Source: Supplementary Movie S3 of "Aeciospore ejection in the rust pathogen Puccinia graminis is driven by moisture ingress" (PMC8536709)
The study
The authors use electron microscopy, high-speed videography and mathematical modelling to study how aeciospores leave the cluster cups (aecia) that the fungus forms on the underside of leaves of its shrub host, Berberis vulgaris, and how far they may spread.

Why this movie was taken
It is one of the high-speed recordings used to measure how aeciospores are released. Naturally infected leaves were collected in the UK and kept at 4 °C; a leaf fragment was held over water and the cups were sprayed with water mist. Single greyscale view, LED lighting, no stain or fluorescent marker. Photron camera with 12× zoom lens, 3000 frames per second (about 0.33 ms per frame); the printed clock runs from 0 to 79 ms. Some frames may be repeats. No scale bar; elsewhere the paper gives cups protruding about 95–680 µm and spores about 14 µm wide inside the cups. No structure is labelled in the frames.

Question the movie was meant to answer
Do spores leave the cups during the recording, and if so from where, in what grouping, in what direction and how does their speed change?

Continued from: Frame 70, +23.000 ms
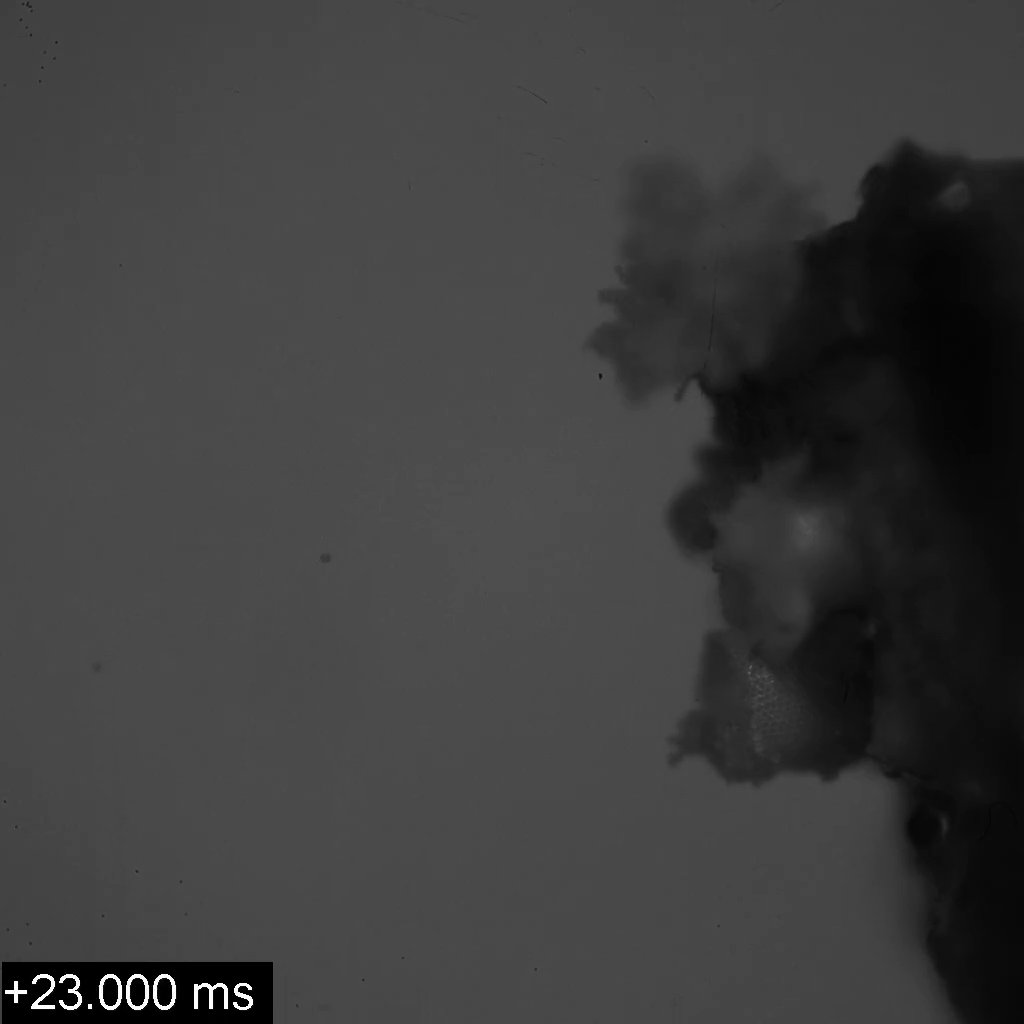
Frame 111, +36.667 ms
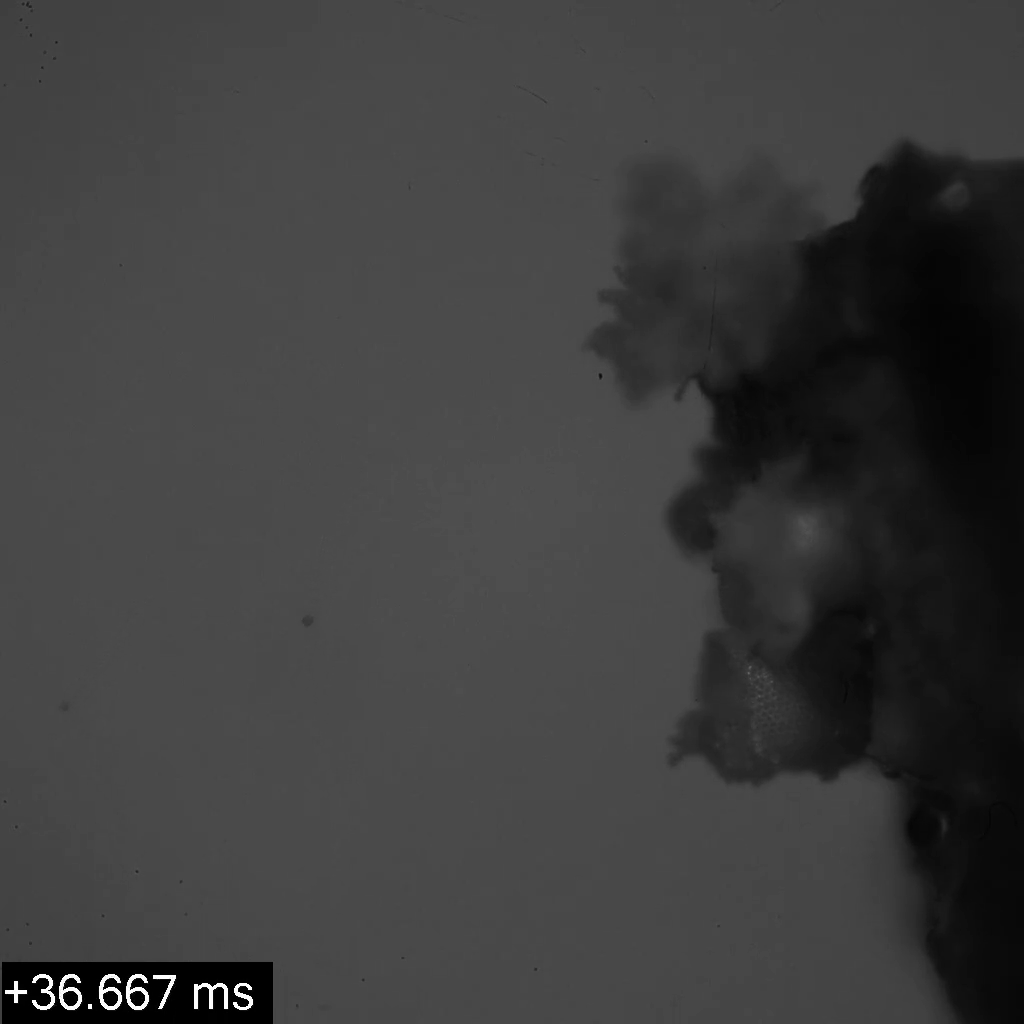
The two airborne particles, probably aeciospores, stay in a pure settling phase, and launch no longer contributes to their travel. Both move in straight lines at steady speed through these 13.7 ms. A body this size should lose its launch motion in a millisecond or two, so the constant outward creep strengthens the case for a weak air current. The nearer particle sinks more than three times as far as it drifts outward, so in calm air it gains little distance.

The nearer particle again falls about 1.6 times faster than the farther one. A touching pair of equal spheres should fall roughly 1.4 to 1.55 times faster than one, so two spores still fit approximately, as does its changing, sometimes lobed outline. Uneven air, unequal spores or a droplet could explain it too.

The aecia release nothing further that I can see, and their peridial lobes hold still. Any turgor building among spores still packed inside remains hidden.

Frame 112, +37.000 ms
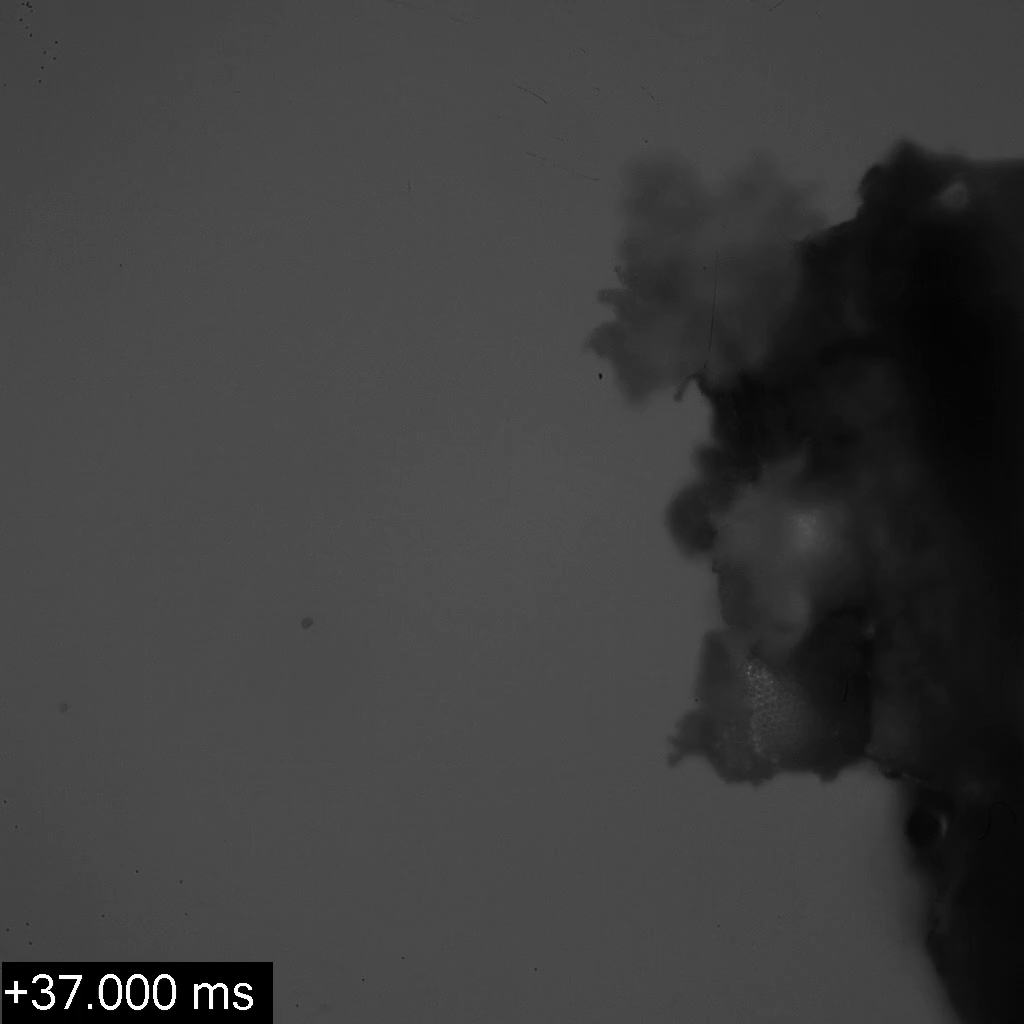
The two airborne particles, probably aeciospores, continue their slow fall, with weight balanced by air drag. In this third of a millisecond each sinks by only a fraction of its own width and barely moves outward, as expected from the steady settling already seen. The step is too short to refine their fall speeds, and the slight change in the nearer one's outline is too close to frame-to-frame flicker to count as tumbling of a spore pair.

The aecia launch nothing new: the peridial lobes, the dark mass beside the middle cup and the faceted patch all hold still. Spores left inside may still be taking up water, unseen. A free 14 µm spore would have dropped about 0.2 mm since time zero, so the fixed speck off the uppermost cup cannot be one.

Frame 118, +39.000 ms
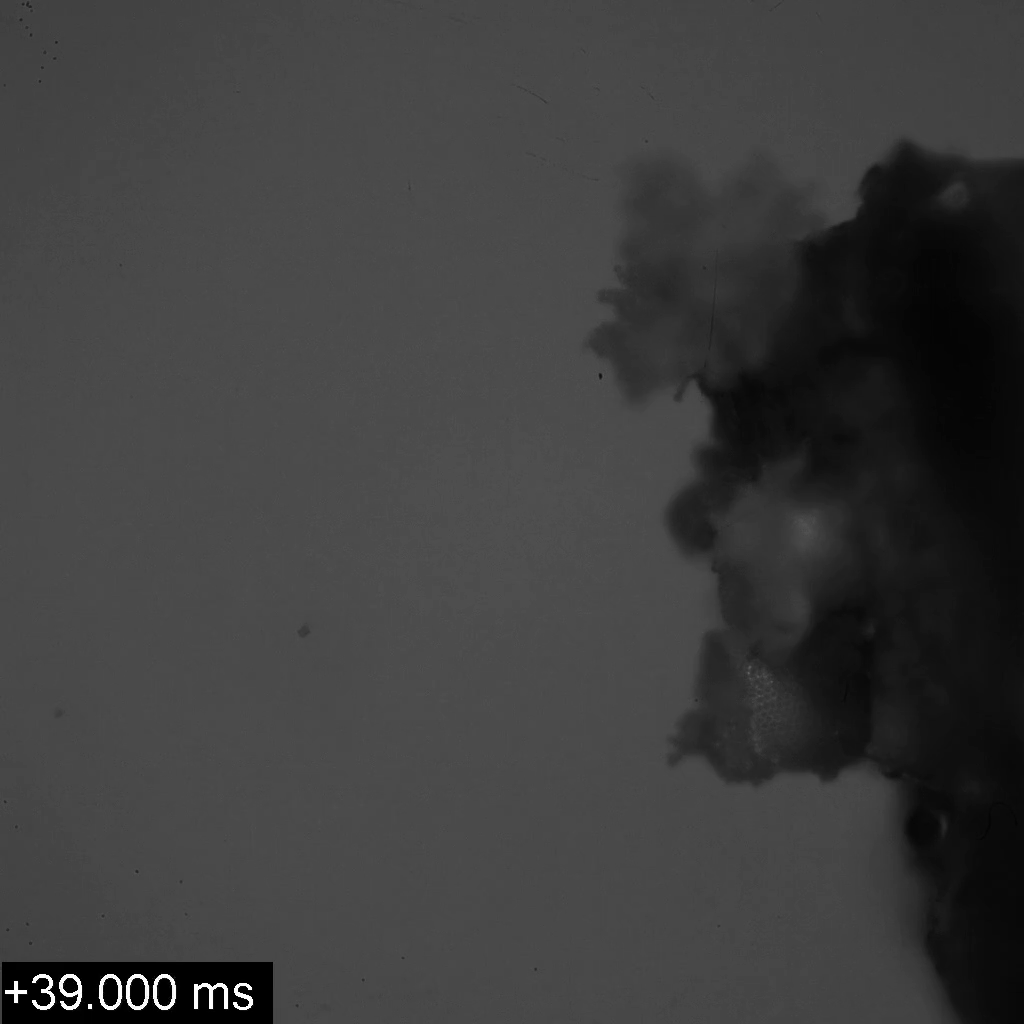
The two airborne particles, probably aeciospores, are still settling, with no sign of the launch left in their motion. Over these 2 ms the nearer one sinks a little less than one body width and the farther one about two-thirds of that, again a ratio near 1.5, and both creep outward, probably on the same weak air current.

Their earlier braking offers a size check that needs no scale bar. The time drag took to stop each one fixes its settling speed, and comparing that with the observed fall makes the lowest cup stand out by roughly 0.6 mm, within the paper's range. The farther body then behaves like a sphere about 20 µm across and the nearer one like about 23 µm. Spores inside the cups are about 14 µm wide. In the paper's Movie S1 a spore in water rounds up and widens by roughly a fifth over several seconds, so a swollen single spore could nearly account for the farther body, and a pair for the nearer. Surface water, unequal spores or a mist droplet could also give these sizes.

The aecia release nothing new, and their peridial lobes hold still, so discharge remains sporadic.

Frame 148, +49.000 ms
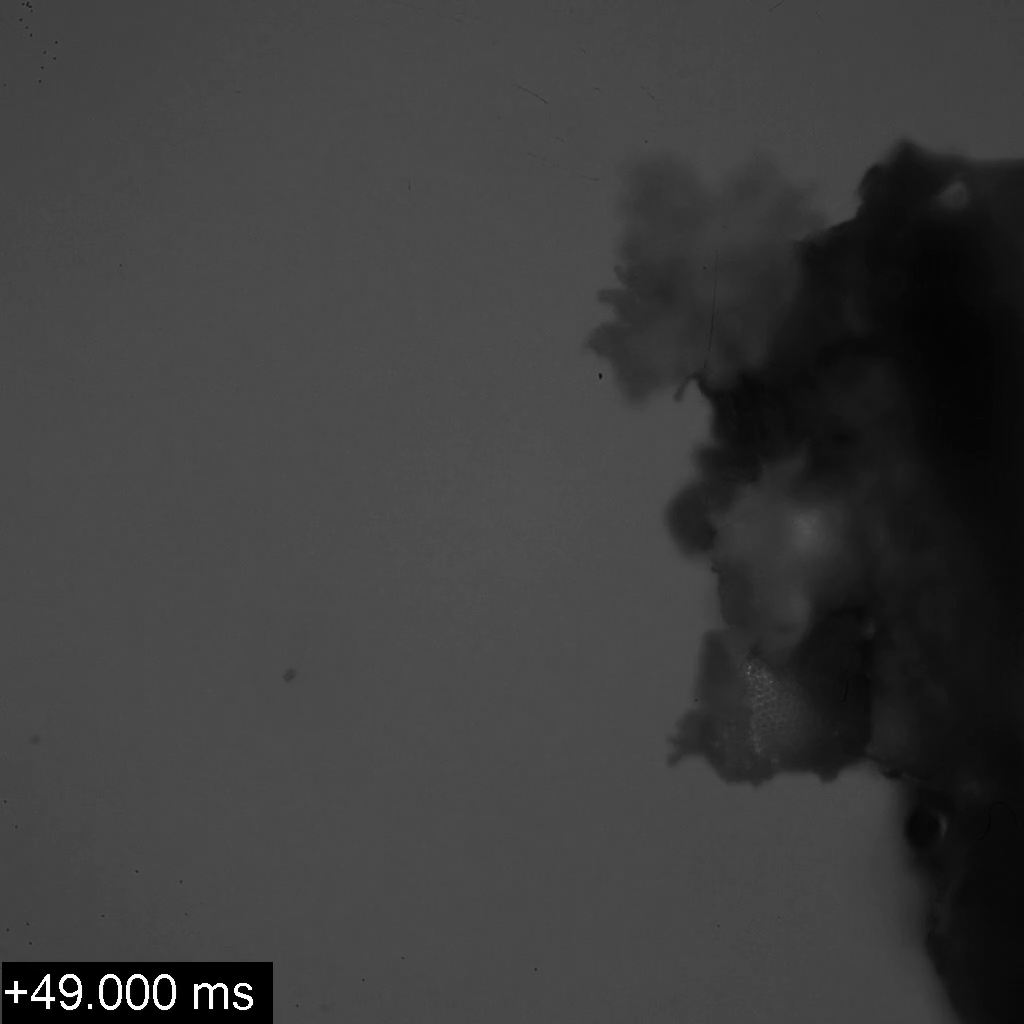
The two airborne bodies, probably aeciospores, keep settling, with drag balancing weight. Over these 10 ms the nearer one sinks about 1.65 times as far as the farther body. Both fall slightly more slowly than at 13 to 23 ms, by a similar absolute amount, which suggests that the air itself has gained a weak upward motion and not that either body has changed.

The nearer body's outline lengthens a little, and its long axis has turned by about 90° since about 10 ms, as a slowly tumbling pair or irregular clump might. Surface tension would hold a mist droplet this small almost spherical, so an uneven, turning outline argues against a droplet, though blur grows as the body goes out of focus. Spores that were pressed together in a cup could have stayed stuck through launch.

The farther body still drifts outward about 1.6 times as fast as the nearer one, consistent with uneven air movement. The aecia release nothing new, and their peridial lobes stay still.

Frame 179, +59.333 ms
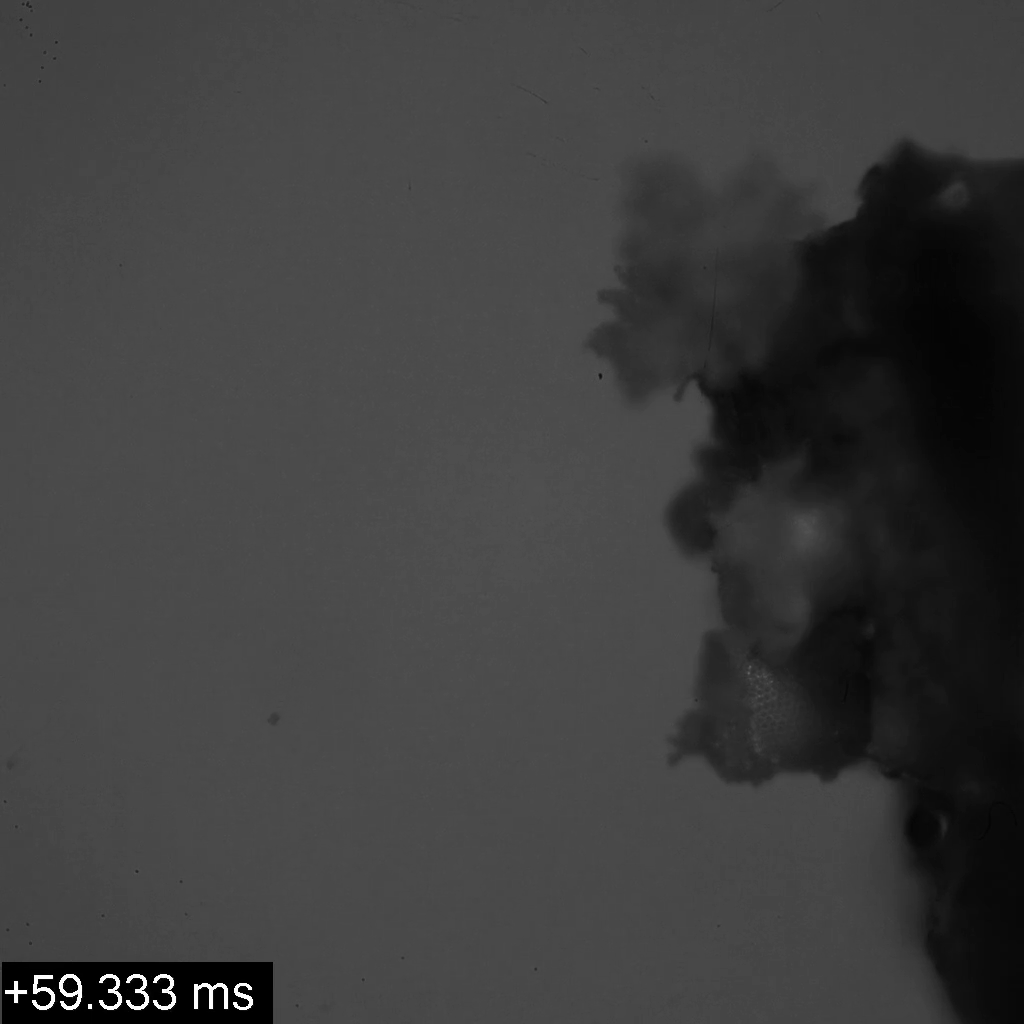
The two airborne bodies, probably aeciospores, are still falling with weight balanced by drag, and launch momentum plays no part. The nearer one sinks and creeps outward smoothly through these 10 ms, so no sudden gust moves it. Its fall is, however, about a tenth slower than at 13 to 23 ms, and the farther body's has dropped by a similar absolute amount, which makes a weak upward air motion more likely.

That shared loss also explains why the nearer body now falls nearly 1.8 times as far as the farther one, up from about 1.5. Taking the same amount from both speeds raises their ratio without either body changing, so the rise is no evidence for more joined spores. The better guide is the ratio of their braking times, about 1.35, close to a touching pair beside one spore but also open to a single, larger spore. The nearer outline stays slightly elongated with its long axis almost fixed, so it shows little tumbling here. "Pair or small clump" remains the best guess.

The aecia release nothing new, and their peridial lobes stay still.

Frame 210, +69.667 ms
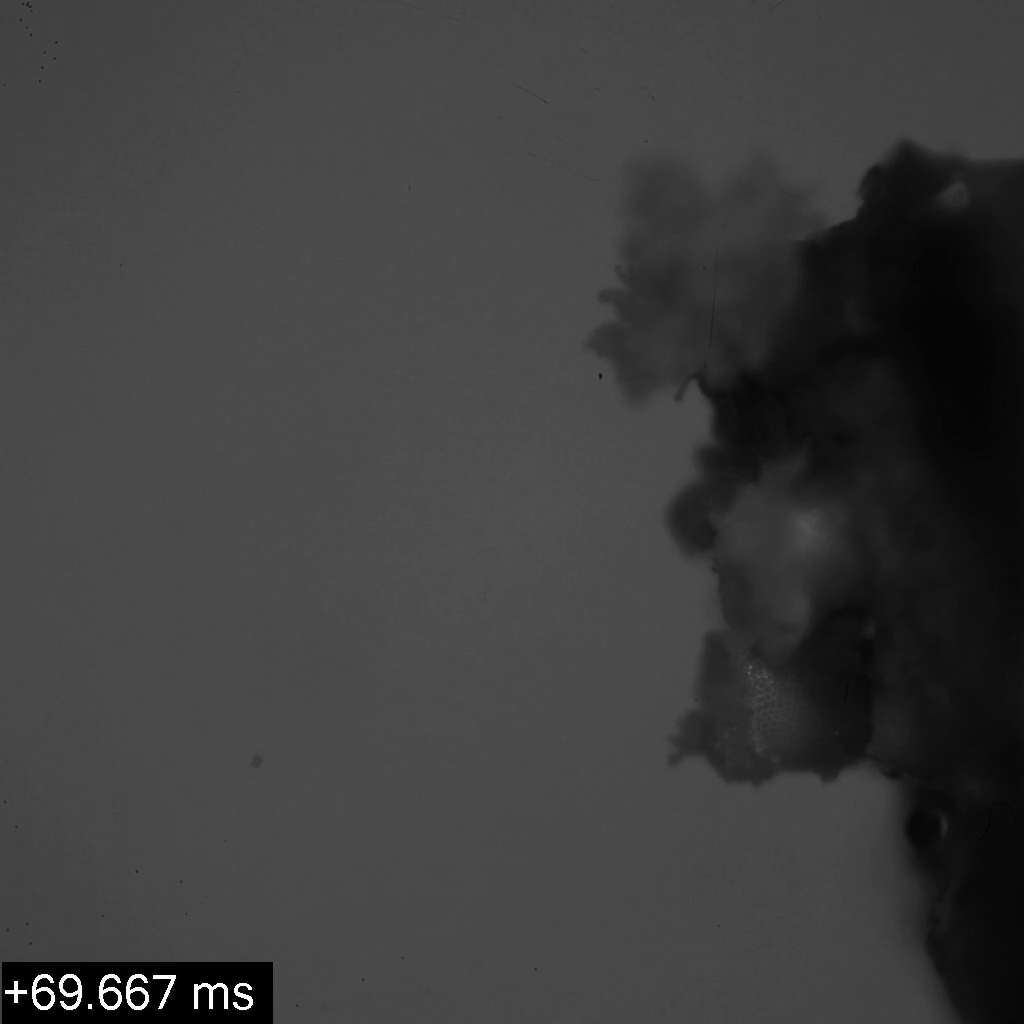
The remaining airborne body, probably a pair or small clump of aeciospores, is still settling smoothly through these 10 ms. Its fall is now about 14% slower than at 13 to 23 ms, while its outward creep has grown to about two-fifths of its fall, against less than a third around 23 to 37 ms. Launch momentum is long spent, so both trends probably come from the air, which seems to move faster outward, and slightly upward, farther from the leaf. The other body also drifted quicker out there, and passed out of view at about 61 ms, ending the comparison of fall speeds.

On the scale from the early braking, the clump is roughly 1.5 mm beyond the lowest cup. In general, such a hop can lift spores out of the slow air next to a leaf, leaving wind to carry them. The clump's outline is slightly elongated and uneven, but its orientation hardly changes and does not settle how many spores it holds. The aecia release nothing new, and their peridial lobes stay still.

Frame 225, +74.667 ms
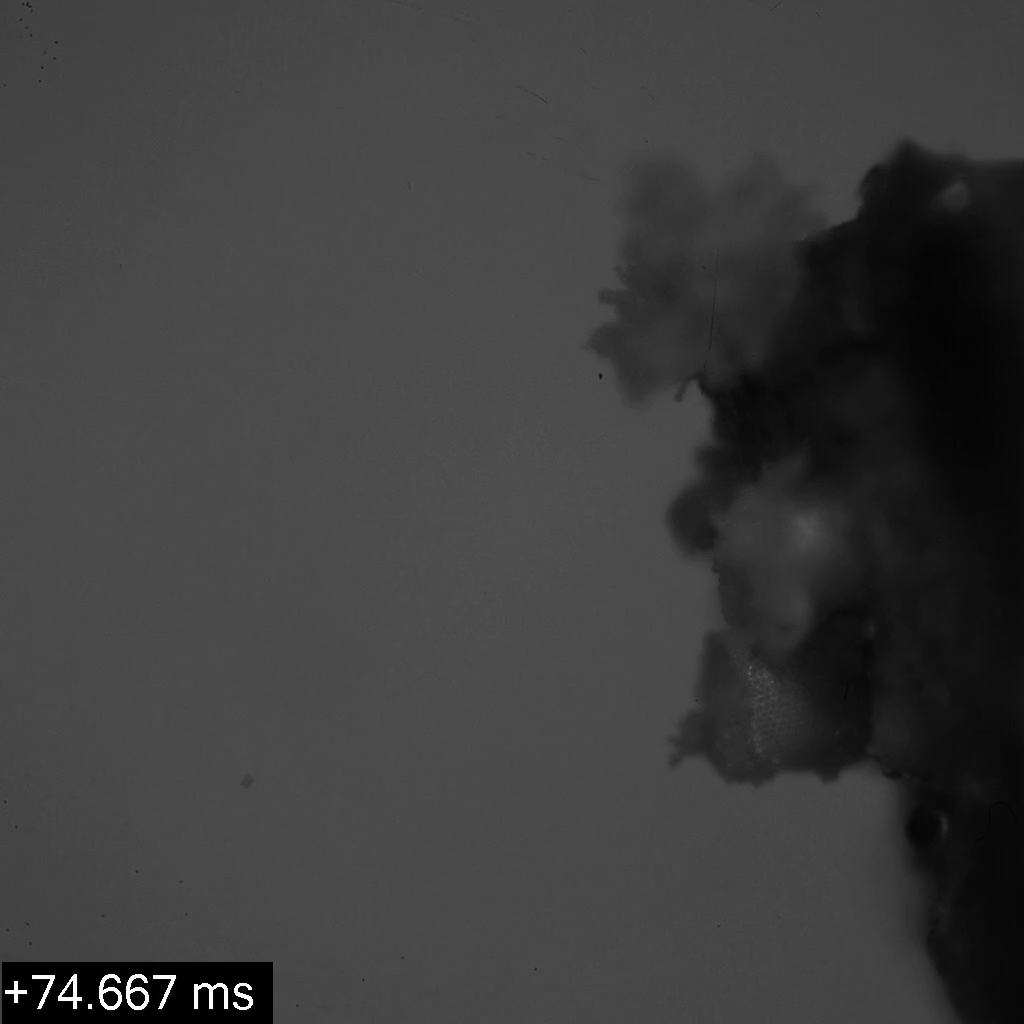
The airborne body, probably a small clump of aeciospores, keeps falling, sinking about one and a half body widths over these 5 ms. Its outward creep is now a little under half its fall, up from about two-fifths in the last interval, and its fall is slightly slower, so the weak air current still seems to strengthen as the clump moves away from the leaf. On the scale from the early braking, it sinks at roughly 1.3 cm/s and drifts at about 0.6 cm/s. At that fall speed, a one-metre drop would take a little over a minute, so even a light breeze could move it much farther than its launch did. Any clumping has a cost, because a single spore falls more slowly and stays up longer.

The clump's outline changes too little to show tumbling or how many spores it holds. The aecia release nothing new, and their peridial lobes hold still.

